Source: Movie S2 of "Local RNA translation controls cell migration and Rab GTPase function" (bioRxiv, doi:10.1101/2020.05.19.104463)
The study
The authors work with MDA-MB-231 human breast cancer cells, a migrating mesenchymal type. They ask what the position inside the cell of the RNA encoding RAB13, a small GTPase involved in vesicle trafficking, means for the protein and for cell migration. They use antisense oligonucleotides (PMOs) directed at the RNA, with control PMOs for comparison.

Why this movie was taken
It illustrates how movement of the cell edge is filmed and measured. Left panel: one live cell expressing Lifeact-GFP (green, labels filamentous actin), plated on collagen IV-coated coverglass; confocal maximum projection of a z-stack. Right panel: the matching edge velocity map computed from the film; only the outline is coloured. Negative values (black to blue) mean retraction, positive values (green, yellow to white) mean extension; the colour bar runs from -3 to 6, units not printed. The flat teal area is background. The printed clock runs from 0 to 58 min, one frame per minute. Scale bar 10 µm. The legend does not say whether this cell received a PMO, or which one.

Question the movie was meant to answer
How does the edge of the cell move over about an hour, where and how fast?

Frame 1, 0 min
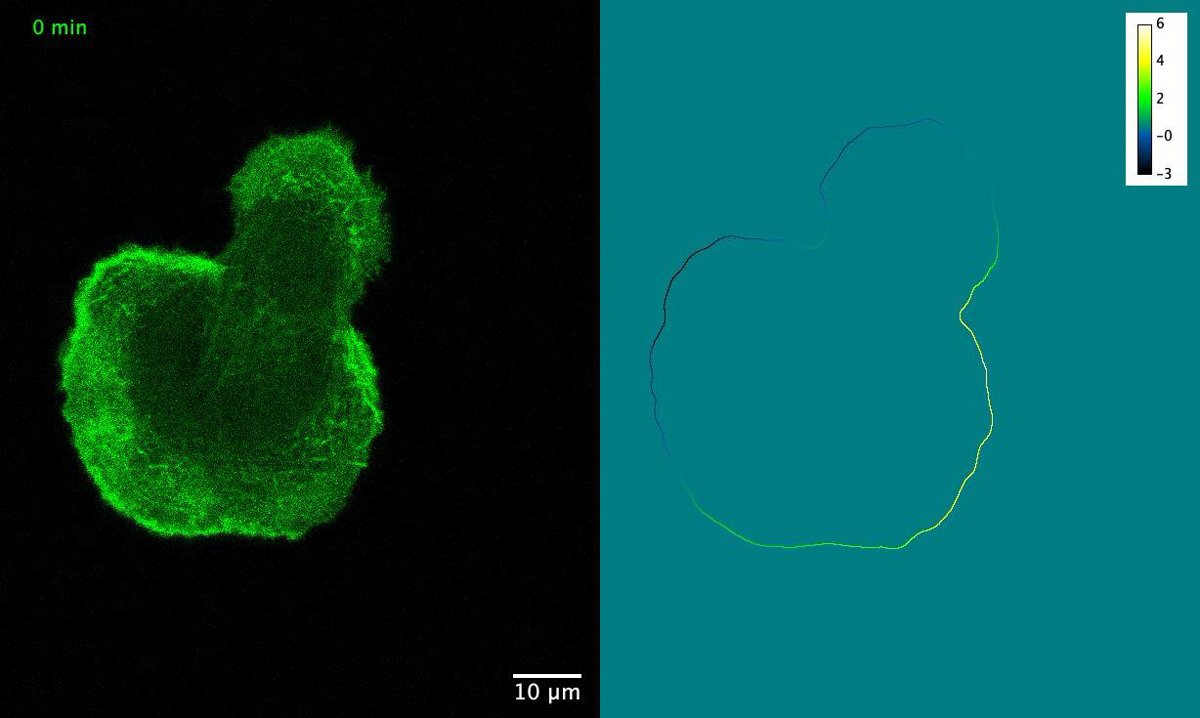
This MDA-MB-231 cell is spread and, according to the velocity map, already polarised, with one flank extending while the opposite flank withdraws; a single frame cannot show that motion itself. In migrating mesenchymal cells, branched actin assembling under the membrane pushes out lamellipodia, integrin adhesions to a matrix such as the collagen IV here give that push traction, and myosin II contraction draws other edges in. Where the edge moves therefore reflects the local balance of polymerisation, adhesion and contraction. The wider study asks whether placing RAB13 RNA at a particular site influences the protein and this machinery; here only F-actin and edge motion are reported, and the cell's PMO treatment is unknown.

The cell has a broad lobe joined through a waist to a smaller one. Lifeact marks F-actin-rich lamellae around both, with short bundles behind the edge, whereas the dim centre is probably the thicker cell body and nucleus. The velocity map assigns the fastest extension to the broad lobe's flank from one side of the waist downward, slower extension to its base, and the strongest retraction to the opposite shoulder; the small lobe is mostly near zero. Because the shoulder mapped as retracting also has a dense F-actin rim, actin abundance alone does not predict protrusion: that rim could be contractile bundles or a folding ruffle.

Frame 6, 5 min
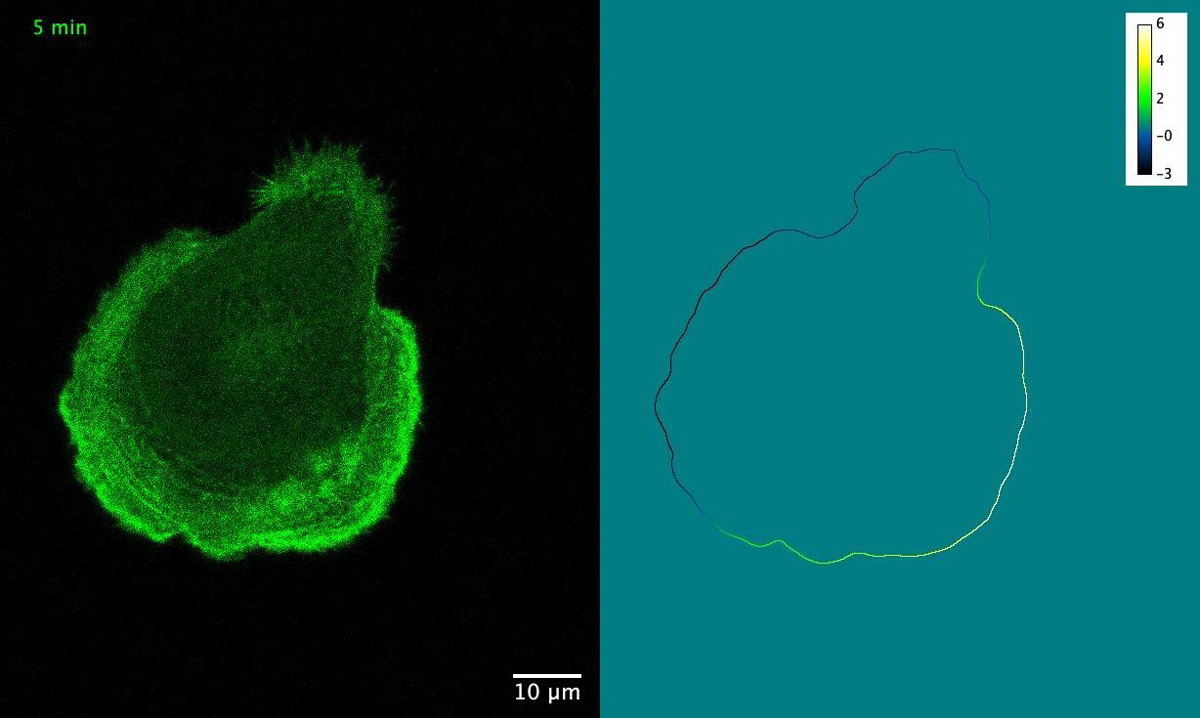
The cell is strengthening its polarity: the leading flank advanced about 5-6 µm in five minutes, roughly 1 µm/min, while the opposite shoulder and small lobe withdrew. As the flank advanced, F-actin filled in from a patchy edge into a broad, continuous lamella running round toward the base, as expected if branched-actin assembly is outpacing retrograde flow. Fine arcs parallel to the edge now lie at the lamella's inner side near the base; in other migrating cells such arcs contain myosin II.

The shoulder held at first, then its dense F-actin rim faded as it pulled in, favouring a collapsing ruffle or lamellipodium over a lasting contractile cable. The small lobe became spiky as it drew back, so these are probably retraction fibres still stuck to collagen, though filopodia are possible. The dim cell body spread into the waist. The far flank barely moved despite mapping as strong retraction, so the velocities probably average a longer window.

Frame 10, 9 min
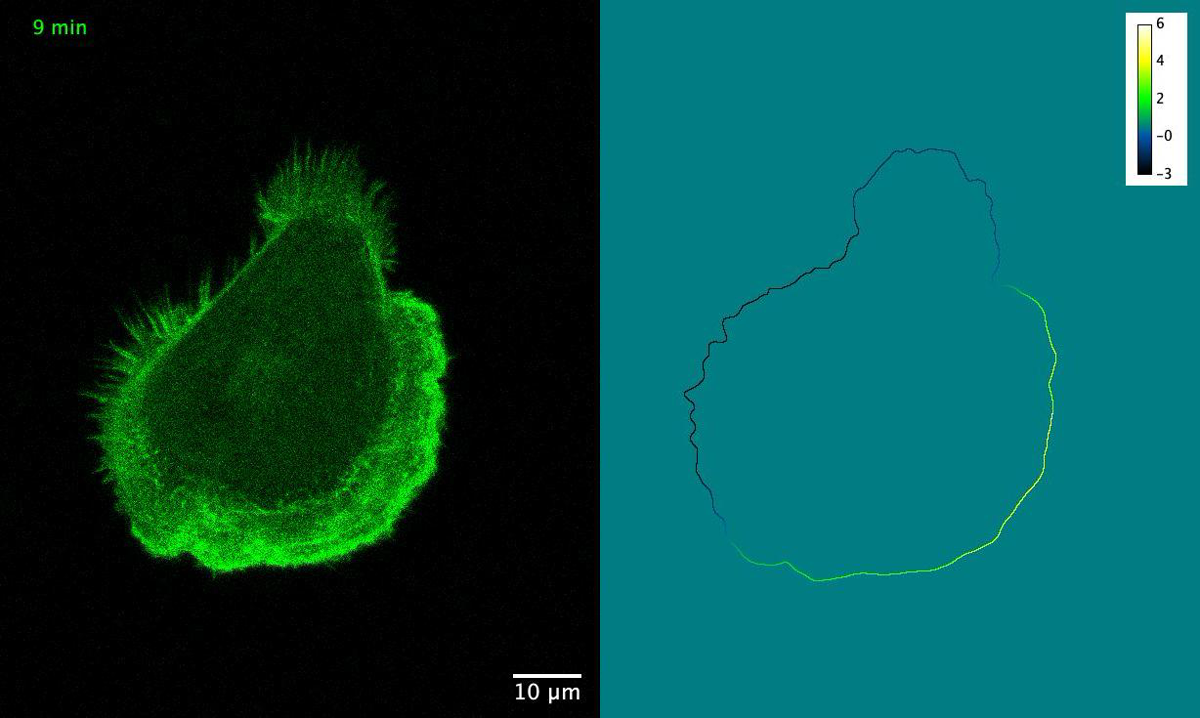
The cell now commits to a front and rear: its shoulder lamella collapses while the opposite flank keeps advancing. Within about two minutes the shoulder's broad F-actin sheet shrank to a taut, nearly straight edge lined by a thin actin bundle, with spikes left inside the area it had covered. That bundle is probably contractile, with myosin II pulling between remaining adhesions. The far flank, almost still earlier, has now withdrawn about 5 µm, which fits velocities averaged over several minutes.

In the small lobe, spike tips stayed nearly in place while the cell body pulled away, lengthening the spikes. This strengthens the case for retraction fibres. The computed outline follows their tips and so understates the body's withdrawal.

The leading flank gained about 4 µm, still near 1 µm/min, although its mapped velocity dropped, so slowing may lie ahead. Short, ragged F-actin bundles now mark the lamella's inner border, possibly where lamellar actin is being compacted or disassembled.

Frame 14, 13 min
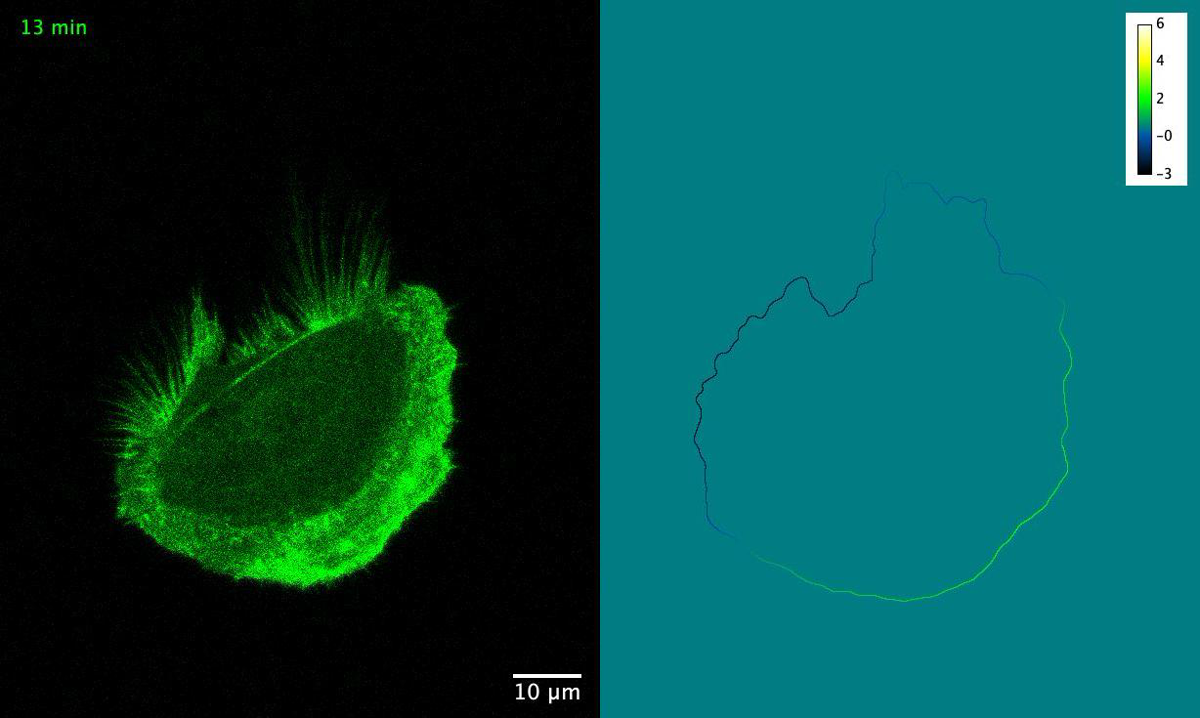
The cell now pulls in its trailing lobe, turning from a two-lobed body into a half-moon with a single front and rear. The lobe's cell body withdrew about 17 µm in four minutes, unevenly: roughly 3-4 µm/min at first, then about 9 µm between 11 and 12 min, then 2-3 µm. Such a burst probably reflects adhesions giving way under myosin II tension. A continuous F-actin bundle along the rear edge supports a contractile role, though tension is not measured.

The lobe's fibres lengthened to about 20 µm and faded while their tips mostly held until the burst and some stayed behind after it, clearly retraction fibres. The velocity map follows them, so it reports near zero where the body moved fastest.

By 13 min, dim cytoplasm and tufts of F-actin lie outside the rear bundle, with shoulder fibres clumped together. This may be recoiling membrane or small re-protrusions.

The leading flank slowed to about 0.3-0.5 µm/min, as its falling mapped velocity suggested, yet kept its dense lamella. Rear release has therefore not yet quickened the front.

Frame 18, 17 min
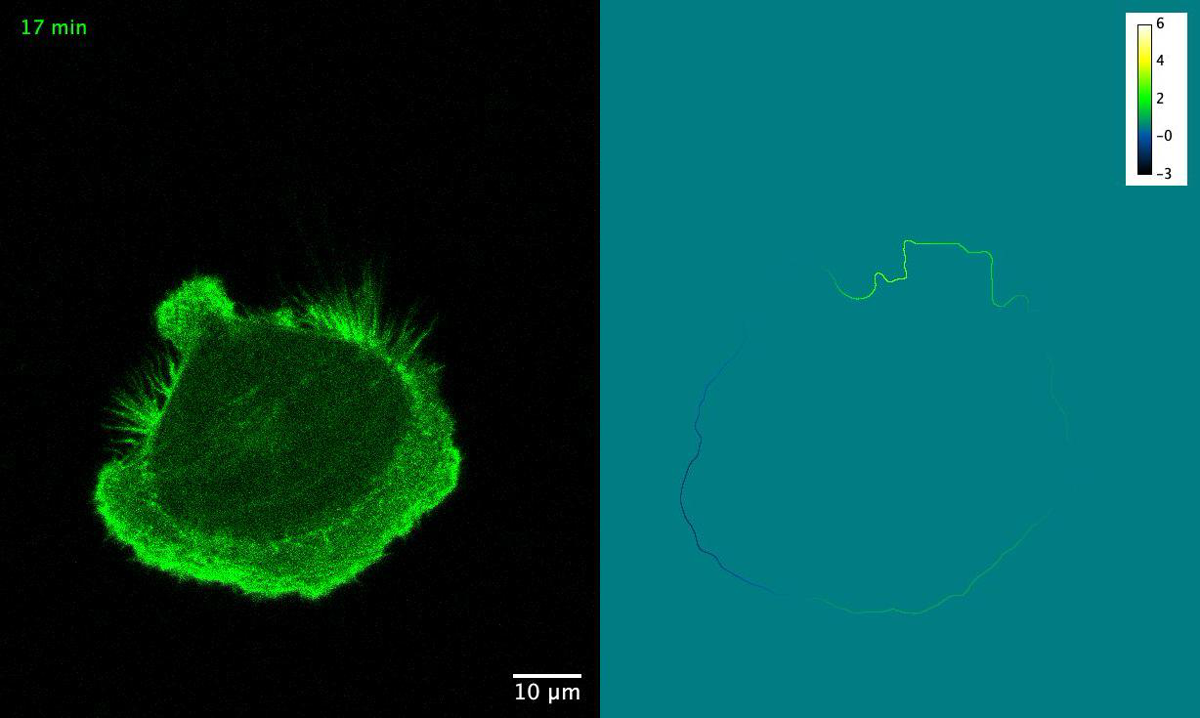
The cell is losing its single front-rear axis: F-actin assembly resumes at its old rear while part of its old front collapses. Between 13 and 17 min the shoulder tuft broadened into a rounded lobe about 11 µm wide with dense F-actin, probably branched-actin re-protrusion between surviving retraction fibres. This weakens the recoil explanation. Cytoplasm spread further past the rear bundle, which then shortened and had nearly vanished by 17 min, so its contractile hold was probably released, whether as cause or consequence.

The leading flank's upper end lost its dense lamella and withdrew by up to 8 µm, leaving spikes. The base advanced only 1-2 µm, but its corner below the shoulder pushed out about 4 µm, shifting the active front along the base.

The velocity map disagrees locally with these four minutes, showing extension over the shrinking fibre fan and retraction at that advancing corner. Its values fit motion averaged over roughly 8-10 min on both sides of a frame, so it blends past with coming motion and need not match a short interval.

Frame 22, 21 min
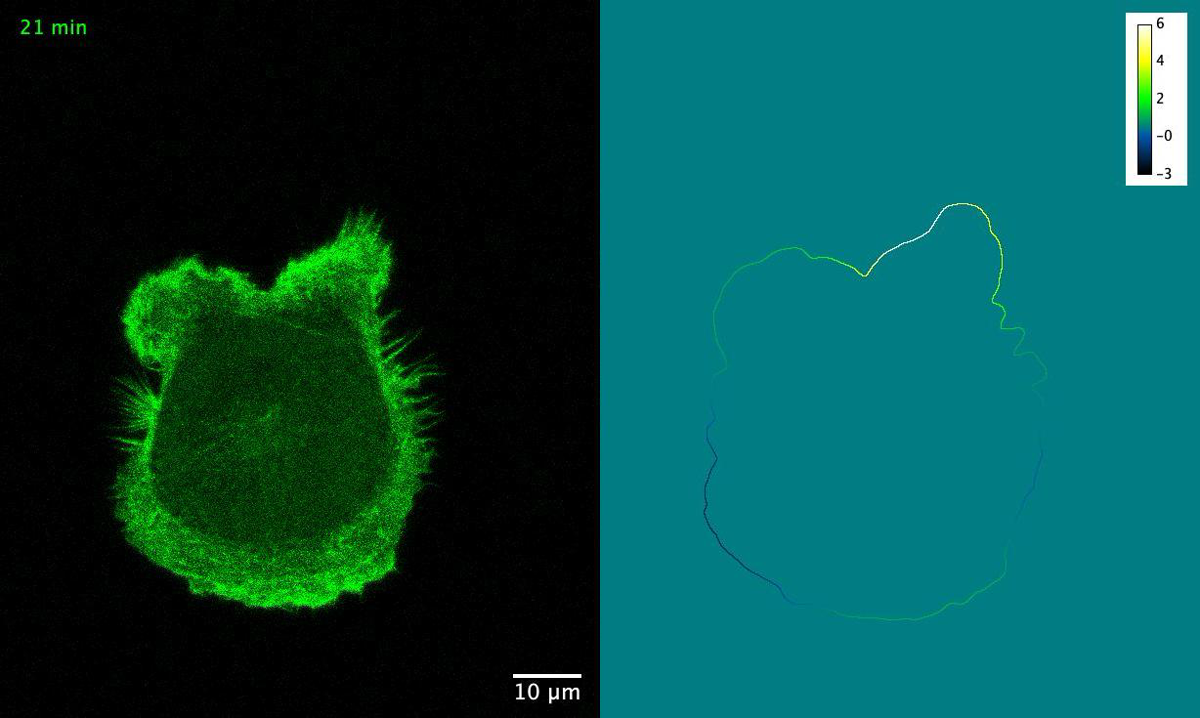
The cell is reversing polarity: F-actin assembly at its old rear now drives the fastest protrusion, while its base still creeps outward. A small tuft at the root of the trailing fibre fan grew into a broad F-actin lobe by 21 min, its dense front advancing about 12 µm in four minutes (3 µm/min, with single minutes above 4 µm) and filling the spaces between fibres. That suggests branched-actin protrusion following membrane still anchored to collagen, and those old adhesions may offer ready traction. The shoulder lobe widened from about 11 to 17 µm and joined it through a continuous rim. A fine F-actin arc, probably a remnant of the old rear edge, appeared behind the rim and then faded.

The former leading flank withdrew about 5 µm, leaving fibres, and the corner below the shoulder lost about 3 µm, while the base gained about 2 µm. The cell is therefore narrowing between two opposed fronts. The 17-min map already carried extension at the fan and retraction at that corner, as an average reaching to both sides of each frame should.

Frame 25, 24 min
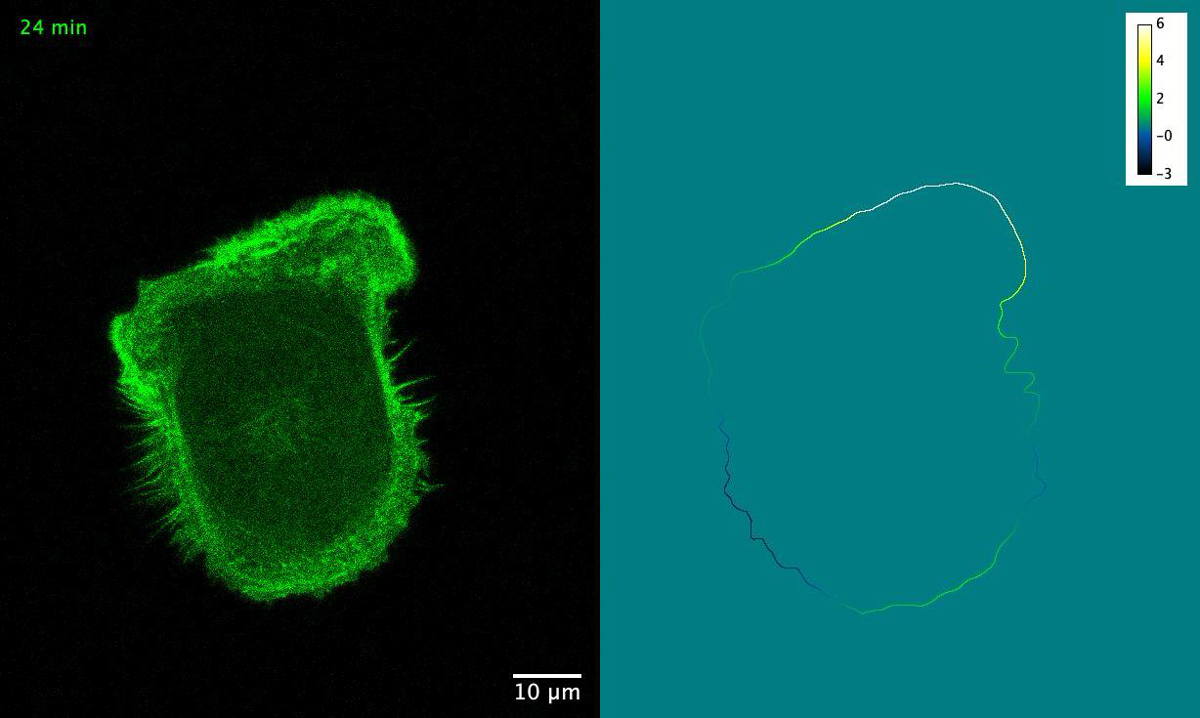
The cell merges its two new protrusions into one broad front while dismantling its old one, so the reversal is now nearly complete. The notch between the shoulder and fan lobes rose about 3 µm by 22 min but stayed open, then filled by about 8 µm in two minutes, leaving a nearly straight F-actin edge. Branched-actin assembly probably spread sideways from both lobes, with membrane tension helping straighten the edge. By 24 min paired dense F-actin ridges line this front, perhaps ruffling or folding where attachment is incomplete.

Below the shoulder, the lamella withdrew about 7 µm and became a row of retraction fibres, while the base lost about 1 µm, ending its creep. The dim cell body narrowed and extended roughly 4 µm toward the new front, consistent with old-side contraction accompanying protrusion. F-actin below the shoulder lobe also began covering nearby fibres.

The map matches the front and fibre row but still reports base extension, strongest toward the corner away from the shoulder; a long average can keep the earlier creep after the edge has stopped.

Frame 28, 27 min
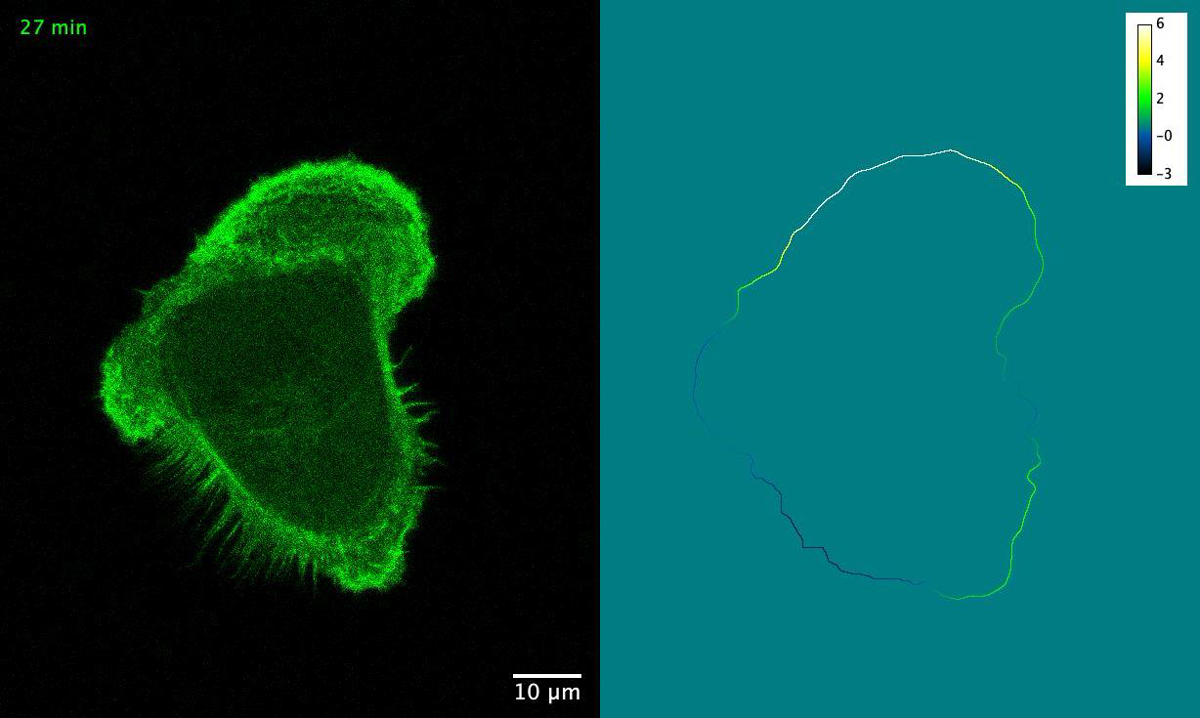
The cell now concentrates its protrusion at one dominant front while stripping away its old side. Between 24 and 27 min the front bulged from a nearly straight edge into a dome, advancing about 5 µm (1.7 µm/min). Its paired F-actin ridges broke into arcs and gave way to a clearer lamella, while a dense band gathered at its inner border. Retrograde flow probably carries actin back there as ruffles resolve. The cell body's front border barely followed, so the lamella widened.

The single broad front did not last: F-actin thinned between the dome and the shoulder, leaving a separate lobe that spread about 6 µm sideways over the retraction fibres.

Below it, the body pulled in roughly 6 µm, bringing part of the base with it, and a taut F-actin bundle now lines that edge, probably contractile. The opposite base corner instead grew a small F-actin tuft, a likely minor protrusion. The mapped base extension was therefore partly right, because it was strongest at this corner.

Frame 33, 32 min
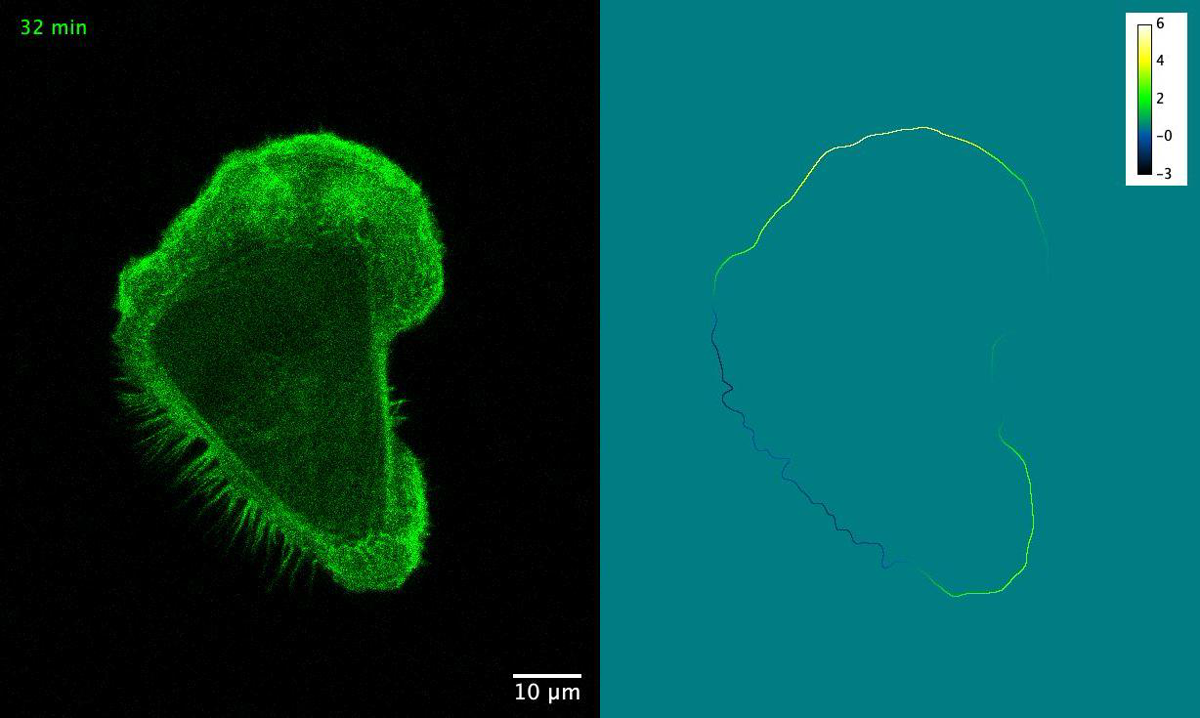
The cell tightens its new polarity, keeping the dome as its main front, abandoning the shoulder lobe and starting a second protrusion at the old side. The dome advanced about 4 µm (0.7-0.8 µm/min, half its earlier pace). Its inner F-actin band broke into short, curled remnants and then dispersed, while broad F-actin patches formed within the lamella and the rim became less distinct. This probably reflects network turnover with thickening or ruffling; flow itself is not resolved.

The shoulder lobe lost its dense rim by 29 min, then drew back onto a comb of fibres backed by a taut bundle, probably contractile; its spread over the fibres was therefore transient. At the opposite base corner, the small tuft first pushed the base tip out about 3 µm by 30 min, then gave that gain back as F-actin assembly turned sideways: by 31-32 min a lamella climbed the former leading flank beside a straight bundle, covering old fibres. This protrusion is therefore more than a minor one.

The 27-min map showed extension at that corner and near-zero motion at the shoulder, where spreading and withdrawal largely cancel in a long average.

